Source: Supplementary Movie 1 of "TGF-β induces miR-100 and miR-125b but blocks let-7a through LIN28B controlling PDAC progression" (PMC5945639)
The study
The authors ask whether two microRNAs, miR-100 and miR-125b, affect the shape, movement and tumour-forming behaviour of pancreatic cancer cells. They raise or block the microRNAs in cultured cells and compare these with control cells.

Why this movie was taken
It is the control in a set of three wound-healing movies. The cells are S2-007, a human pancreatic cancer line described as mesenchymal-like, from clone Zc-11, which carries the control miRZip lentiviral vector and no microRNA inhibitor. The two companion movies show clones with miR-100 or miR-125b blocked. A confluent layer was scratched with a 20 µl pipette tip, washed with PBS and kept at 37 °C. Single panel, greyscale phase contrast, no fluorescent marker. The methods give one image every 30 min for 24 h after scratching; the file has 46 frames and no printed clock. No scale bar is visible.

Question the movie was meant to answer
How do the control cells at the edges of the scratch behave over time, and what happens to the cell-free gap?

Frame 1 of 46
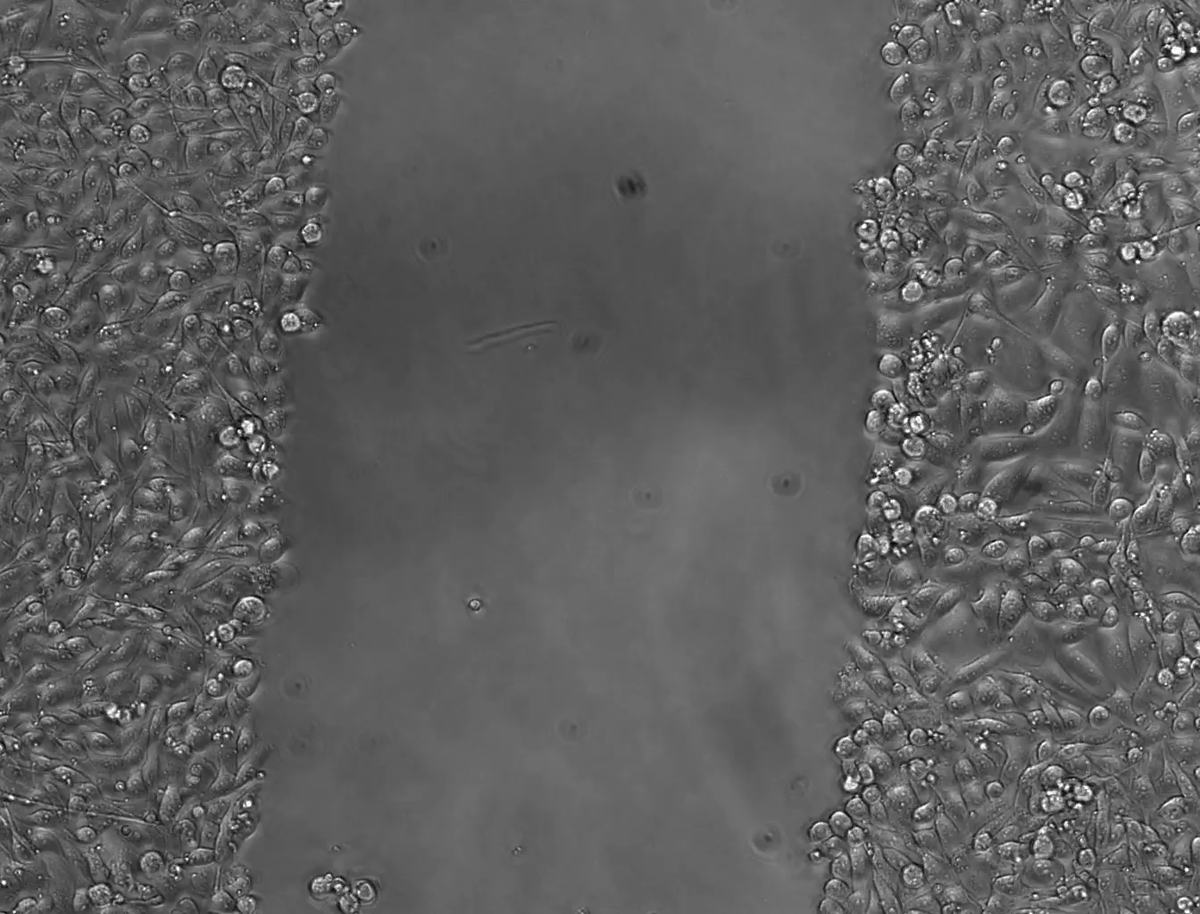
The S2-007 pancreatic cancer cells have just lost their neighbours along two facing fronts and have not yet begun to close the gap between them. Behind each front, many cells are elongated and spindle-shaped and lie at varied angles, as expected of a mesenchymal-like line. The layer is uneven: on one side, broad, flat, well-spread cells sit among tightly packed small ones.

In other scratched cultures, the newly free edge lets cells polarise. Rac-driven actin assembly pushes out lamellipodia, integrin adhesions grip the substrate, and myosin contraction pulls the body forward. Cells with weak cadherin junctions often advance loosely or singly rather than as a sheet. Division can also help fill the space. Clone Zc-11 carries only the control vector, so its movement sets the baseline for judging the miR-100 and miR-125b blocks.

For now, the fronts are fairly abrupt, and I see no broad lamellipodia reaching into the gap. Many edge cells are round and phase-bright, which fits cells torn from their adhesions by the tip, though some could be dying or in mitosis; phase contrast alone cannot separate these. The gap is almost cell-free, apart from a small cluster of rounded cells, probably dislodged by the scratch.

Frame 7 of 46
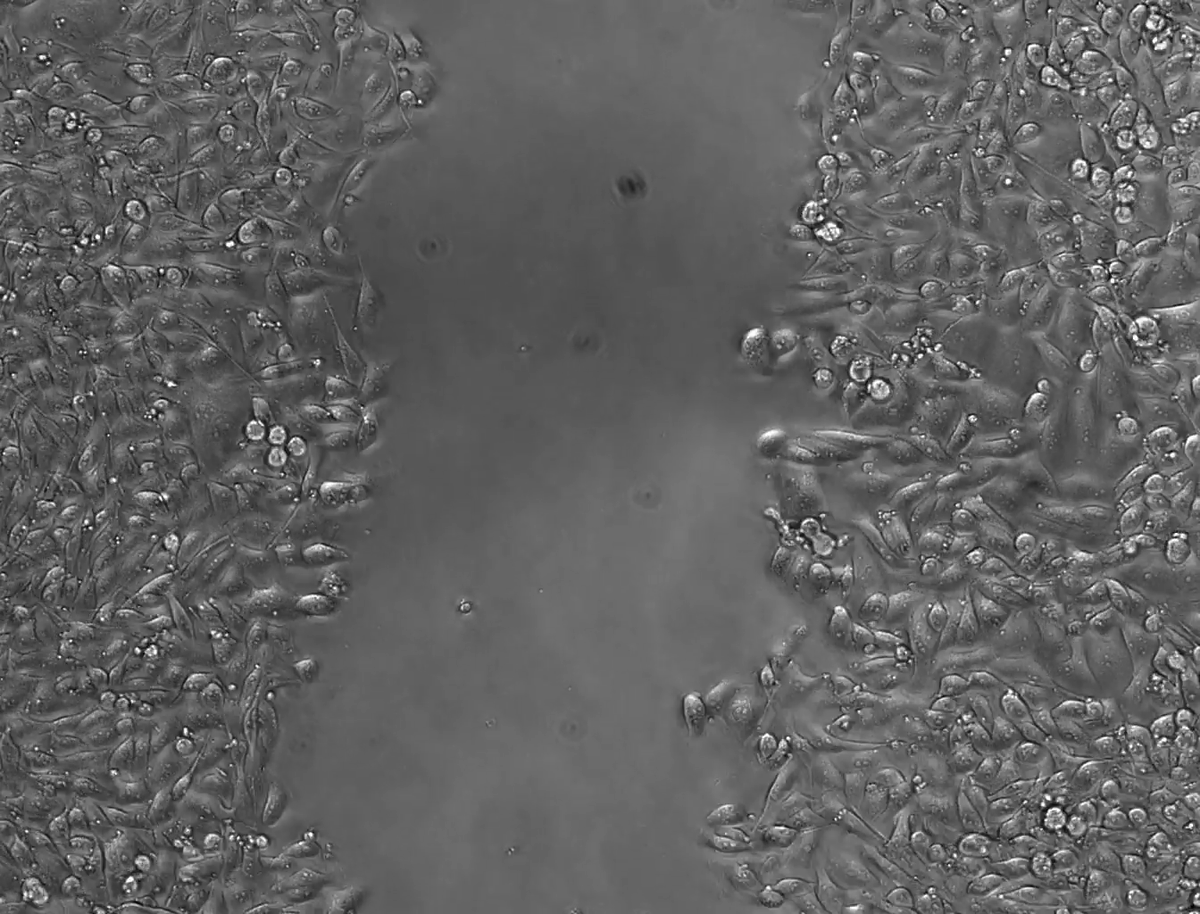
Both fronts of S2-007 cells are now migrating into the gap, narrowing it by roughly a quarter in about 3 to 3.5 h, with the right front gaining somewhat more than the left. That is too fast for division to be the main cause, so crawling must do most of the work. In one step both fronts gain about twice as much as in the steps around it, and cells deep in both layers shift unusually far too; an image is probably missing there, so I would not read it as a burst.

The advance starts within the first hour or so, then the straight edges break into uneven projections. Spindle cells turn their long axes toward the free space, and one elongated cell leads several aligned cells behind it. Elsewhere a small group pushes well ahead of its neighbours, with little contact to the layer. This suggests front-rear polarity with loose cell-cell adhesion, as expected of a mesenchymal-like line, though Rac activity and cadherins are not visible here.

Many rounded edge cells do not lead. Flatter cells overtake some, while a beaded string of others stays round and is carried along. Those are probably damaged or dying rather than in mitosis. One front has reached the dislodged cluster; whether those cells joined it is unclear.

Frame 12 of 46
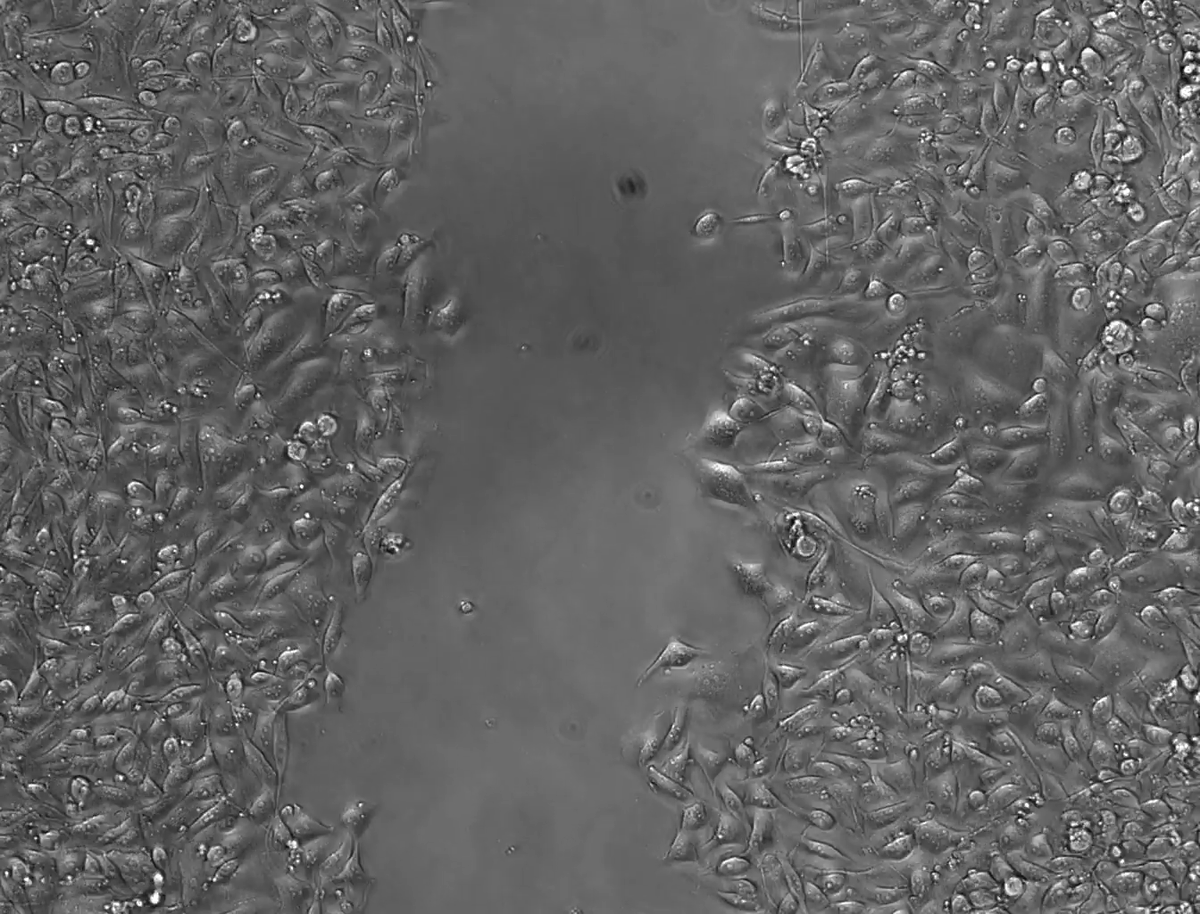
S2-007 cells keep crawling into the gap, narrowing it by roughly another fifth in about 2.5 h, perhaps a little slower than before. The advance is patchy: the upper part of one front barely moves, while cells farther along both fronts gain ground. The layer behind stays largely continuous, so followers must be moving or spreading to keep pace.

Several rounded cells at the tip of one front flatten and become angular, and the forward group spreads as neighbours fill in behind it. This probably reflects new adhesions and actin-driven protrusion. It also corrects my earlier emphasis on damage: some rounded edge cells were viable and re-spread. The beaded clump, by contrast, stays round and nearly stationary as migrating cells pass it, so it still looks damaged or dying.

One compact cell appears ahead of its front about halfway through, then creeps forward, joined to the layer by a thin strand. That is probably a slowly releasing tail, consistent with weak cell-cell cohesion, though the strand could be a residual contact with another cell.

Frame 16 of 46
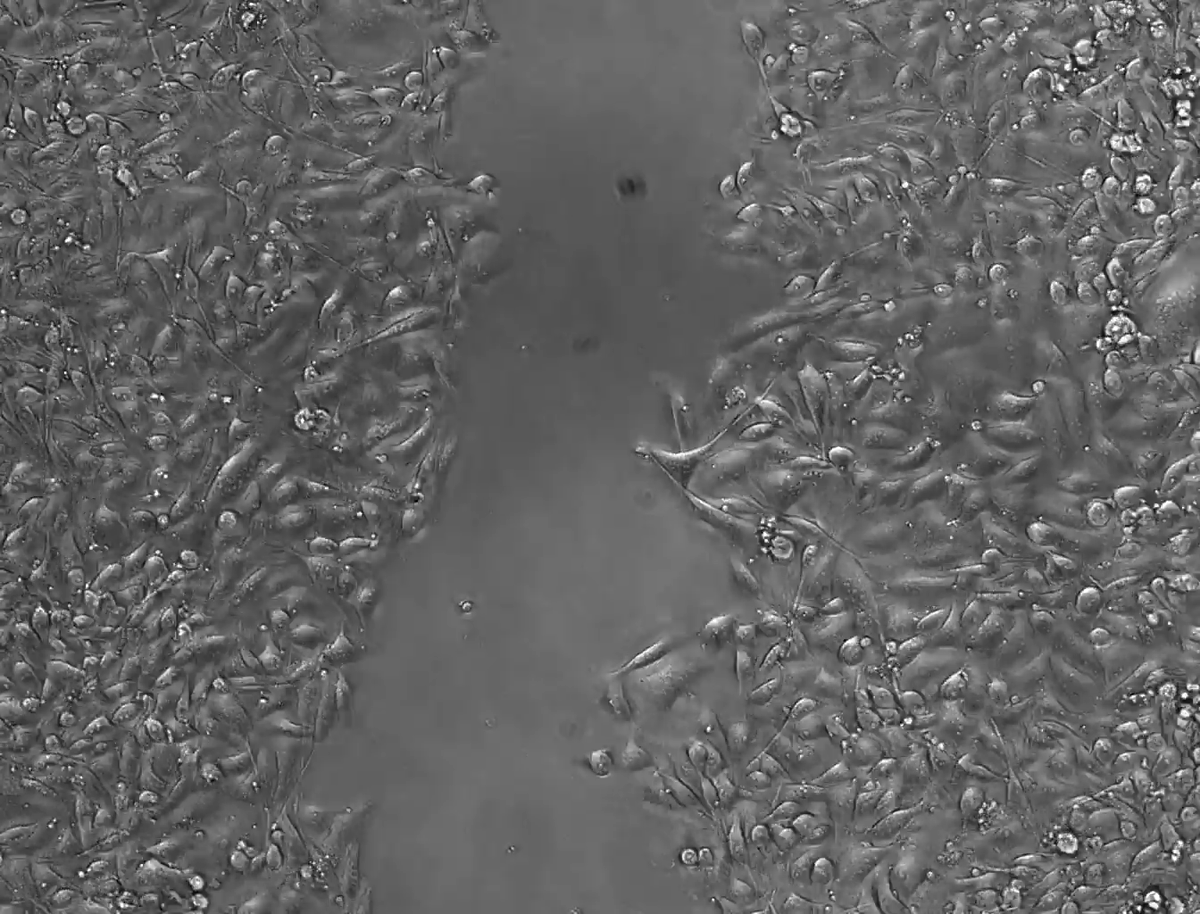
S2-007 cells keep closing the gap by crawling, narrowing it by roughly another 15% in about 2 h, a slower advance in absolute width than in the previous interval. The places of advance have changed: the upper fronts, including the stretch that had lagged, now gain ground, while the lowest stretch hardly moves. Each region seems to protrude and pause on its own schedule, as expected of a loosely coupled front.

At the most advanced point, two plump edge cells stretch within the first hour into thin spindles that meet at one tip, leaving concave margins behind. They probably pull forward at the tip while adhesions or neighbours hold their rears. The beaded clump still hardly moves.

The compact cell I described as creeping ahead did not keep advancing; the layer caught up with it, and the strand is gone, so sustained solo escape looks less likely.

One rounded cell now sits ahead of the lower front, and a round doublet nearby could be newly divided daughters, though its two bodies differ in size and I cannot confirm mitosis.

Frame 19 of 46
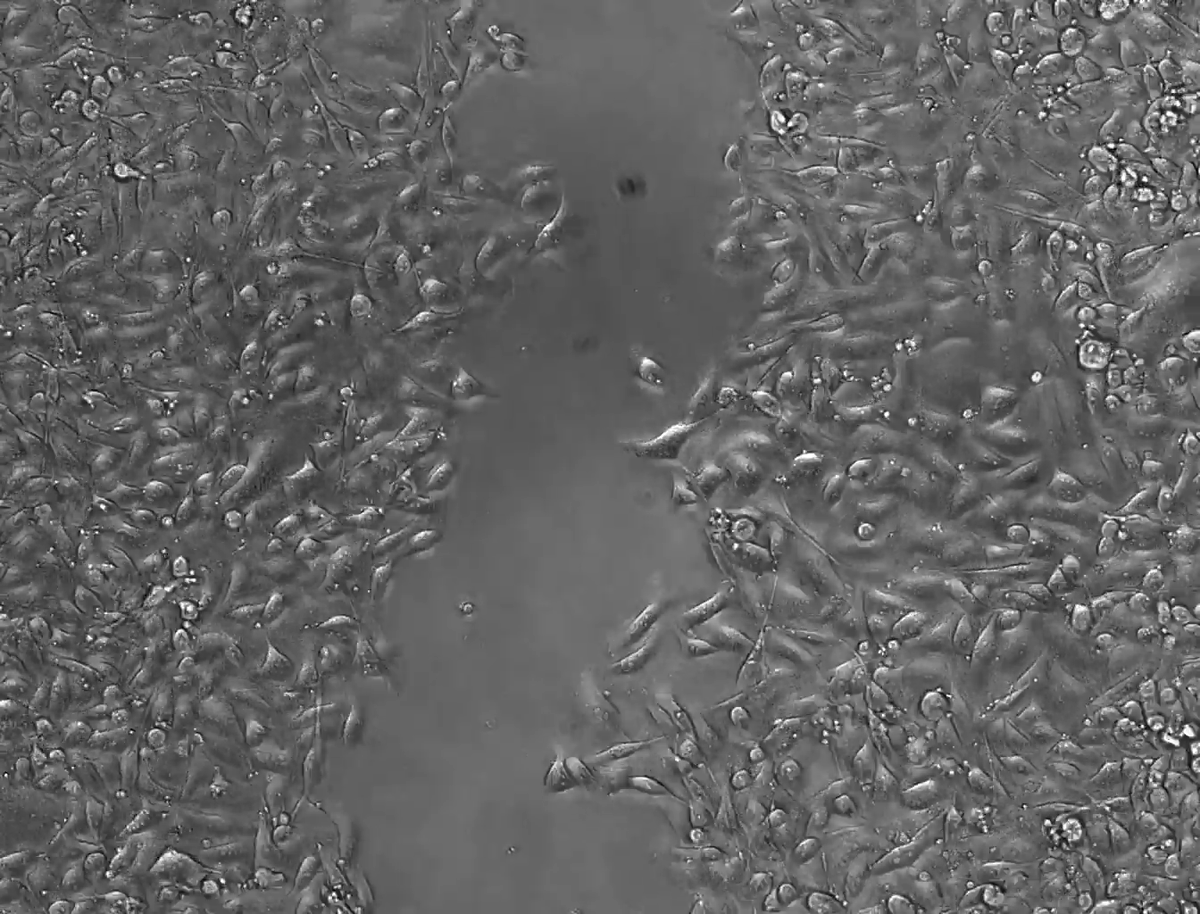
S2-007 cells keep closing the gap, narrowing it by roughly another 10–15% in about 1.5 h, largely through small groups that surge while the neighbouring front barely moves. The strongest surge comes on the previously slower-looking left front, where a rounded edge cell flattens and several cells push out behind a curved leader. On the opposite front, the rounded cell ahead of the lower edge becomes wedge-shaped within half an hour and then heads a short chain, so it was viable and probably re-formed adhesions.

The paired spindles come apart late: the lower one loses its long link to the shared tip, and the beaded clump beside its rear shifts toward the gap. Probably a tip adhesion failed and contraction dragged the clump, though neighbours could have pushed it.

Near this tip, one compact cell now sits separate from the layer and creeps farther into the gap. This revives solo escape as a possibility and fits weak cohesion, though thin contacts may be unresolved.

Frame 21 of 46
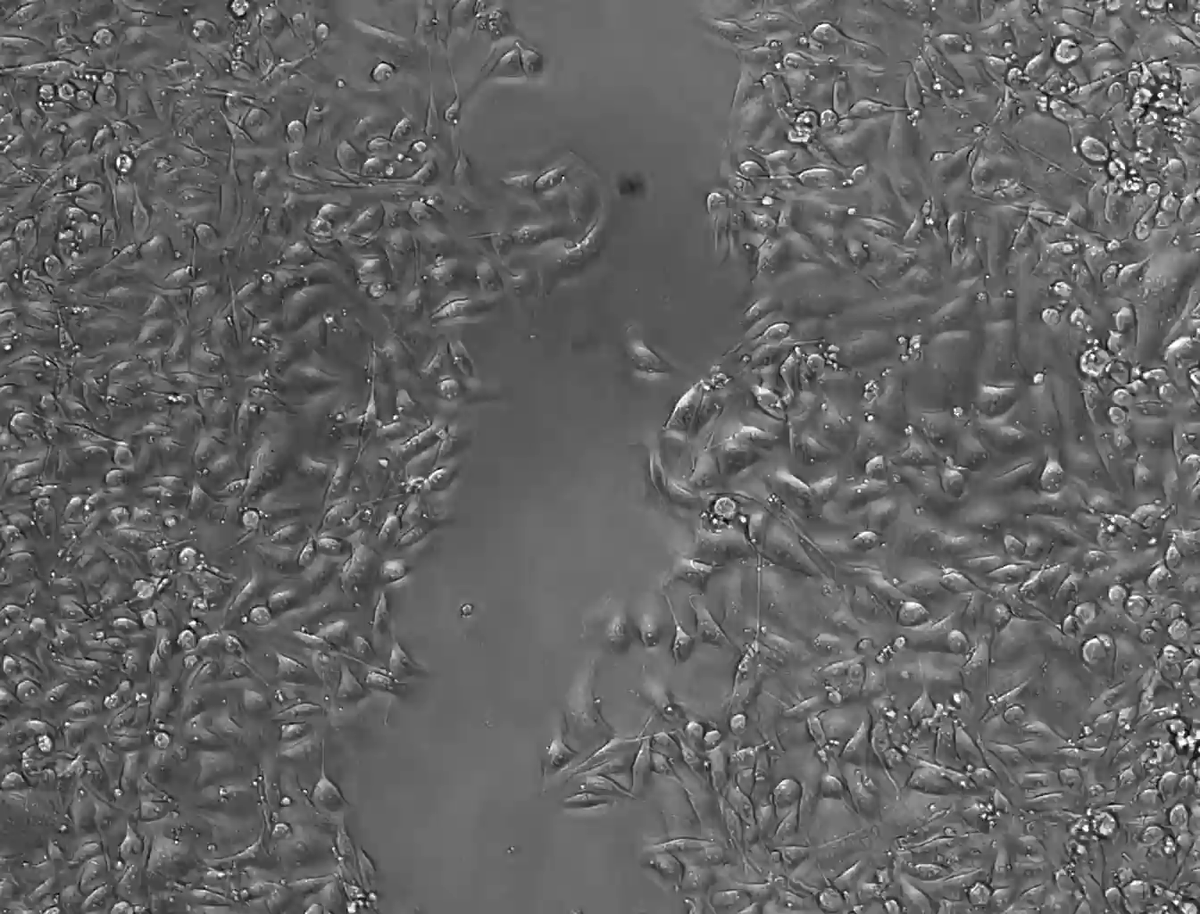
S2-007 cells narrow the gap only a little over this hour, because new protrusions on one front are partly offset by a retraction on the other. The curved leader on the left front keeps advancing and broadens into a smooth arc with followers behind it, which fits a wide lamella with a contractile rim, though actin is not visible. Opposite and farther down, the remaining spindle of the former pair keeps its long tip for the first half hour, then loses it. Its body curves back while neighbours below bulge forward, together making a convex margin. Probably the tip adhesion released under tension and protrusion shifted sideways.

The separate compact cell spreads into a fan with a thin tail but barely advances, so it is viable and attached, without yet showing sustained solo escape.

The lower chain's leader also nearly stalls while cells gather behind and beside it, turning the chain into a broader wedge. Deep in the layer, smaller cells shift around broad flat cells that stay put.

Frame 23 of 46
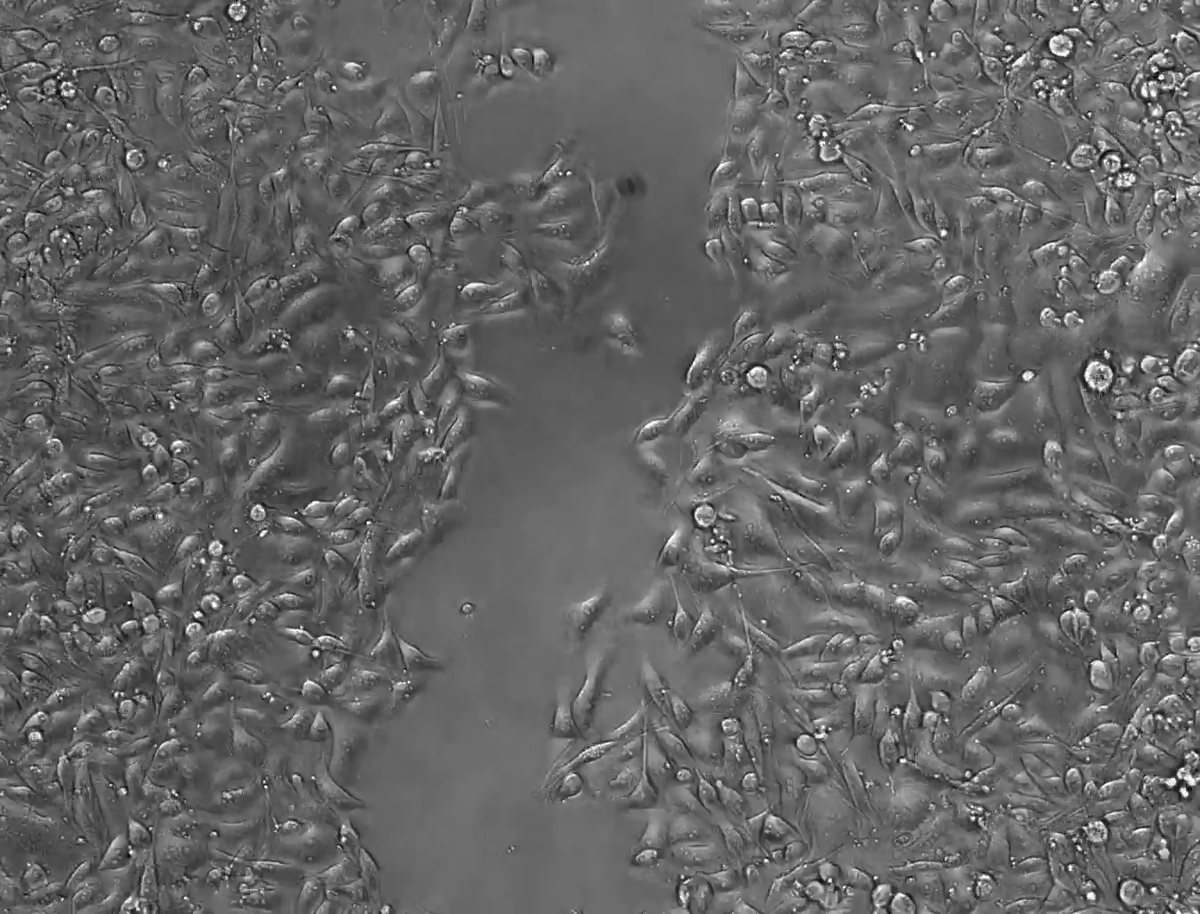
S2-007 cells narrow the gap by perhaps another 10% in this hour, and both curved margins are remodelled. The left-hand arc holds for half an hour, then its smooth rim resolves into separate spindles and small protrusions with little net advance, although the lobe keeps a rounded outline. If a shared contractile rim shaped it, as I suggested, the rim was short-lived, as loose cell-cell adhesion would predict; curved neighbours lying end to end could equally hold the outline. Opposite, the convex margin sharpens within half an hour into a point, with spindle cells strung behind it, probably because pulling refocuses on one leader.

The separate compact cell pulls in its tail and rounds up, then spreads again slightly farther into the gap. That fits rear release followed by new protrusion, and makes slow solo migration more credible. Just above the lower wedge, another rounded cell elongates and appears to separate from its neighbours, while the wedge's tip still stalls.

Deep in the layer, a plump cell acquires a midline cleft, possibly a division, though two overlapping cells could look the same.

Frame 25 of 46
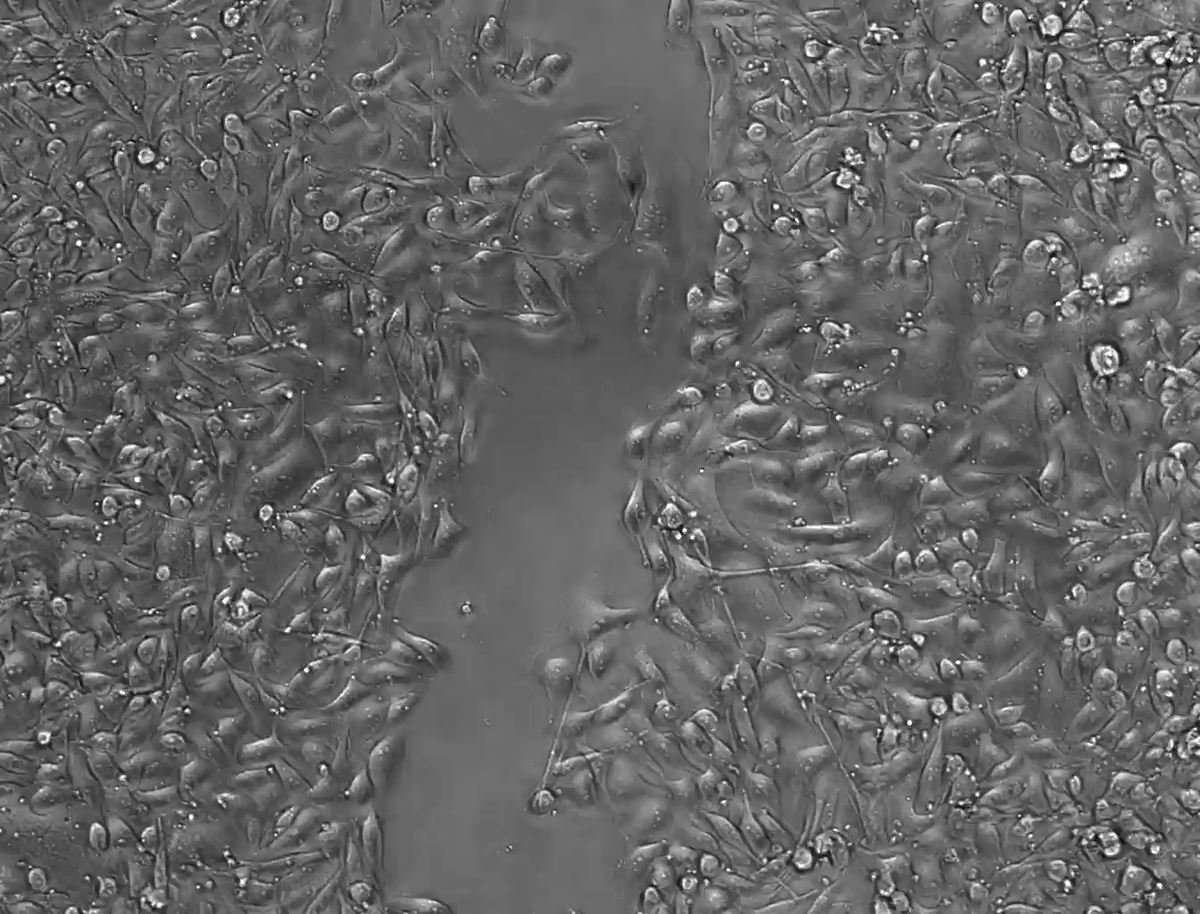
S2-007 cells nearly bridge the upper gap, but most of the gain falls in the second step. Cells across both fronts and deep in the layer rearrange much more than in an ordinary half hour, while debris in the gap stays put. Because 46 images are fewer than 24 h at 30 min would give, some are probably missing here, so I would not read this as a burst of migration.

The left front's upper projection becomes a rounded lobe of curved cells, with thin cells beyond it close to the opposite front. One could be the former compact cell, but its identity is lost. Opposite, spindles fill the concavity below the pointed margin and lie along the edge, while the middle left front gains little.

The lower wedge fills in behind a rounded tip cell that still stalls, now joined to a long thin process, perhaps an unreleased tail. The clefted deep cell first resolved into two neighbouring rounded bodies, making division more likely.

